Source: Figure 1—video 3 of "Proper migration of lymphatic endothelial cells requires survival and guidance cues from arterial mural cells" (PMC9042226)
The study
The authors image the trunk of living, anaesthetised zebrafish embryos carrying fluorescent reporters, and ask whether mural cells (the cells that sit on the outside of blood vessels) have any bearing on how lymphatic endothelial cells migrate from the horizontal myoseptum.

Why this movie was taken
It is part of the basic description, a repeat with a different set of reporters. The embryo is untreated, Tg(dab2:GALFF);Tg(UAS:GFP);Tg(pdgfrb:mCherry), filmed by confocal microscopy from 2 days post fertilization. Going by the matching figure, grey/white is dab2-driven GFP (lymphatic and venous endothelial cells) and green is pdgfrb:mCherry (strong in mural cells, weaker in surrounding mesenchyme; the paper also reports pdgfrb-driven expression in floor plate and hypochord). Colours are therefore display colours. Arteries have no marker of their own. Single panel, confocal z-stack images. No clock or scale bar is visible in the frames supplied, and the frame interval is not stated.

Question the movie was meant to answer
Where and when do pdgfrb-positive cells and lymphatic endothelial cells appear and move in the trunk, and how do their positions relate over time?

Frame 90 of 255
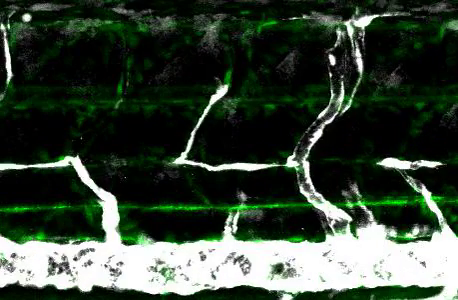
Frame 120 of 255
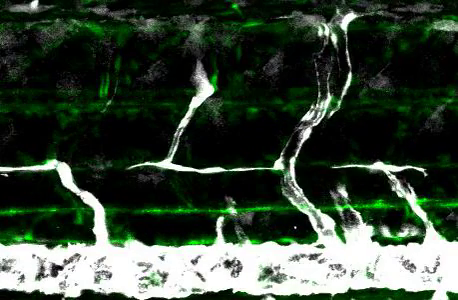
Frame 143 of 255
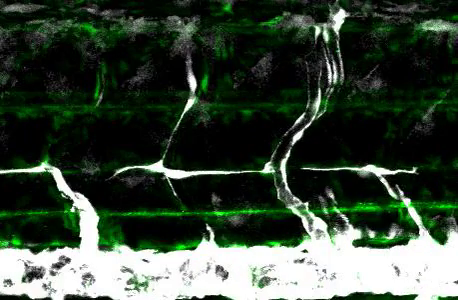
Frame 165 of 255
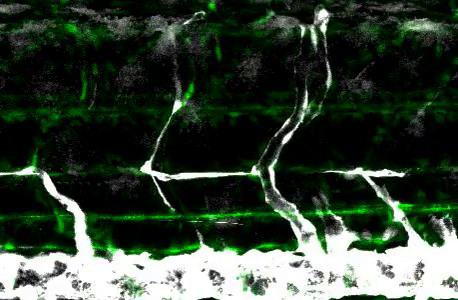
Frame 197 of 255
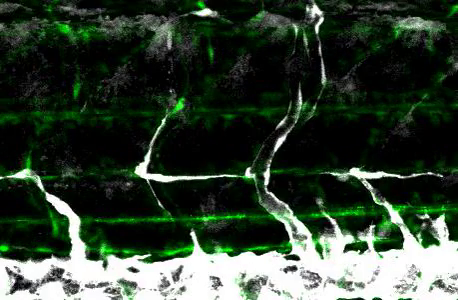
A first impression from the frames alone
Above the bend, the climbing lymphatic strand appears to leave the pdgfrb-positive line rather than follow it. Frames: the dab2-positive process meets the pdgfrb-positive cell at the floor plate level (79-93). From about 101 its extension climbs on the other side, and a dark gap separates it from the pdgfrb streak (143-158). By 186-218 a second, higher pdgfrb-positive body lies well to the side of the strand. A line through the two pdgfrb-positive bodies has a slant similar to the near vein, whereas the lymphatic strand runs straighter. Known: trunk lymphatic cells usually follow arterial intersegmental vessels. Inference: either the artery lies under the pdgfrb line and the cells climb off it, or the higher pdgfrb body is not on the artery. My notes assumed a shared route all the way up. The dimness of the upper strand may mean it lies at another depth.

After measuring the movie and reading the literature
Lymphatic strand climbs beside the mural cell line
In one trunk segment a growing lymphatic strand touches a vessel-supporting cell and then climbs slightly to one side of it; a second embryo with a labelled artery shows a similar layout, so it is probably still following the artery, although that cannot be tested in this movie.

The decisive test cannot be run on this movie: there is no arterial marker and no depth, so whether the strand leaves the artery is not settled. What can be measured is one lymphatic strand in one embryo.

That strand climbs from the horizontal myoseptum, meets a pdgfrb-positive cell at the floor plate level, and continues to the dorsal margin to the left of the pdgfrb signal. The gap is real: in 10 of 10 time points between frames 105 and 173 it measures 12-17 px at one level above the bend and 13-18 px slightly higher. Contact and gap coexist, so a constant channel shift does not explain them. The gap widens slowly, by about 1.5-2.5 px in median, at all four levels that could be followed. Some of this may reflect the lower pdgfrb body sliding ventrally. Near the dorsal margin the gap is not measurable.

A second, higher pdgfrb body brightens during the movie. The inference from its position fails: a line through the two bodies leans about 31 degrees, while the near vein leans 3-8 degrees over those rows. This body may lie on the far wall, on another vessel, or off any vessel. Its brightening would suit a newly forming pericyte, but that is inference.

Other movies give context, one strand each. In Figure 1-video 1, with a labelled artery, a strand touches the mural process at the bend and then runs about 17 px, or 8 um, to one side in 23 of 23 late frames at one level, with the artery beyond. That is the only repeat of the side-step among five movies. In Figure 5-video 1 the strand lies a median of about 4.6 um from the arterial wall above the bend, and in Figure 1-video 2 within 0-7 px of the vessel wall. Figure 4-video 5 is mixed: close below, but with larger and unresolved distances at the two most dorsal levels. Figure 1-video 4 does not test the point.

The simplest reading, about 65%, is the layout the paper already states: mural cell sandwiched between lymphatic strand and artery (Figure 1B). Against it, this gap is about 1.4-1.7 times that in video 1, it widens, and with the same reporters Figure 1-supplement 1C shows a strand directly against the pdgfrb streak. A true departure, about 15%, remains possible. No mechanism was tested. Interest is low; a 3D stack with an arterial marker would decide it.

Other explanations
1. The higher pdgfrb body lies off this artery (a contralateral vessel or mesenchyme in the projection): about 55%, compatible with the best explanation. FOR: it is 24-30 px from the faint pdgfrb line, about 12 px beyond a second faint line at x 299-302, and its slant matches no vessel here. AGAINST: in Fig 1-video 4 pdgfrb cells line two parallel columns, apparently both sides of one vessel, so it may be the far wall of a wide artery. Its brightening fits a newly forming pericyte, since these arise on segmental vessels at 54-73 hpf (PMC7644104).
2. The strand really leaves the artery above the bend: about 15%. FOR: the gap is larger than in video 1, widens slowly, and a strand can bow off the artery in Fig 5-video 1, though below the bend. AGAINST: near-wall distances in the 2 movies where the near wall was resolved and the layout in video 1.
3. Registration, drift or saturation artefact: about 5%. Contact and gap coexist in the same time points, so a constant channel shift fails. Saturated white can hide pdgfrb under the strand.
4. The faint pdgfrb line is not on the artery: about 15%; no arterial marker here to exclude it.

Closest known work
Nearest: PMC9042226 (source, opened): same order of strand, mural cell and artery; does not describe the projected gap. PMC7264274 (opened in passages): lymphatic precursors leave the horizontal myoseptum and migrate along arterial segmental vessels; no mural-cell gap in the passages read. PMC7644104 (opened in passages): perivascular fibroblasts become pericytes on arterial and venous segmental vessels; the pdgfrb passages concern blood vessels, not lymphatic strands. Left as new: only the size and slow widening of the gap in one strand. Bussmann 2010 and Cha 2012 are known only as cited in the source.

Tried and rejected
Two-body line as the artery's course: rejected, 31 degrees against 3-8 for the vein. My own first statements that the gap is stable in time and narrows dorsally: withdrawn after a check. "Twice the controls": narrowed to about 1.4-1.7 times video 1. Values after about frame 210 at y 48-56, and jumps to 23-35 px, were set aside because the peaks become too dim or switch structure. Near arterial wall in video 1 was not resolved; Fig 4-video 5 peak distances are noisy, -6 to 33 px. First automatic search for the video 1 bar failed; it was found later.

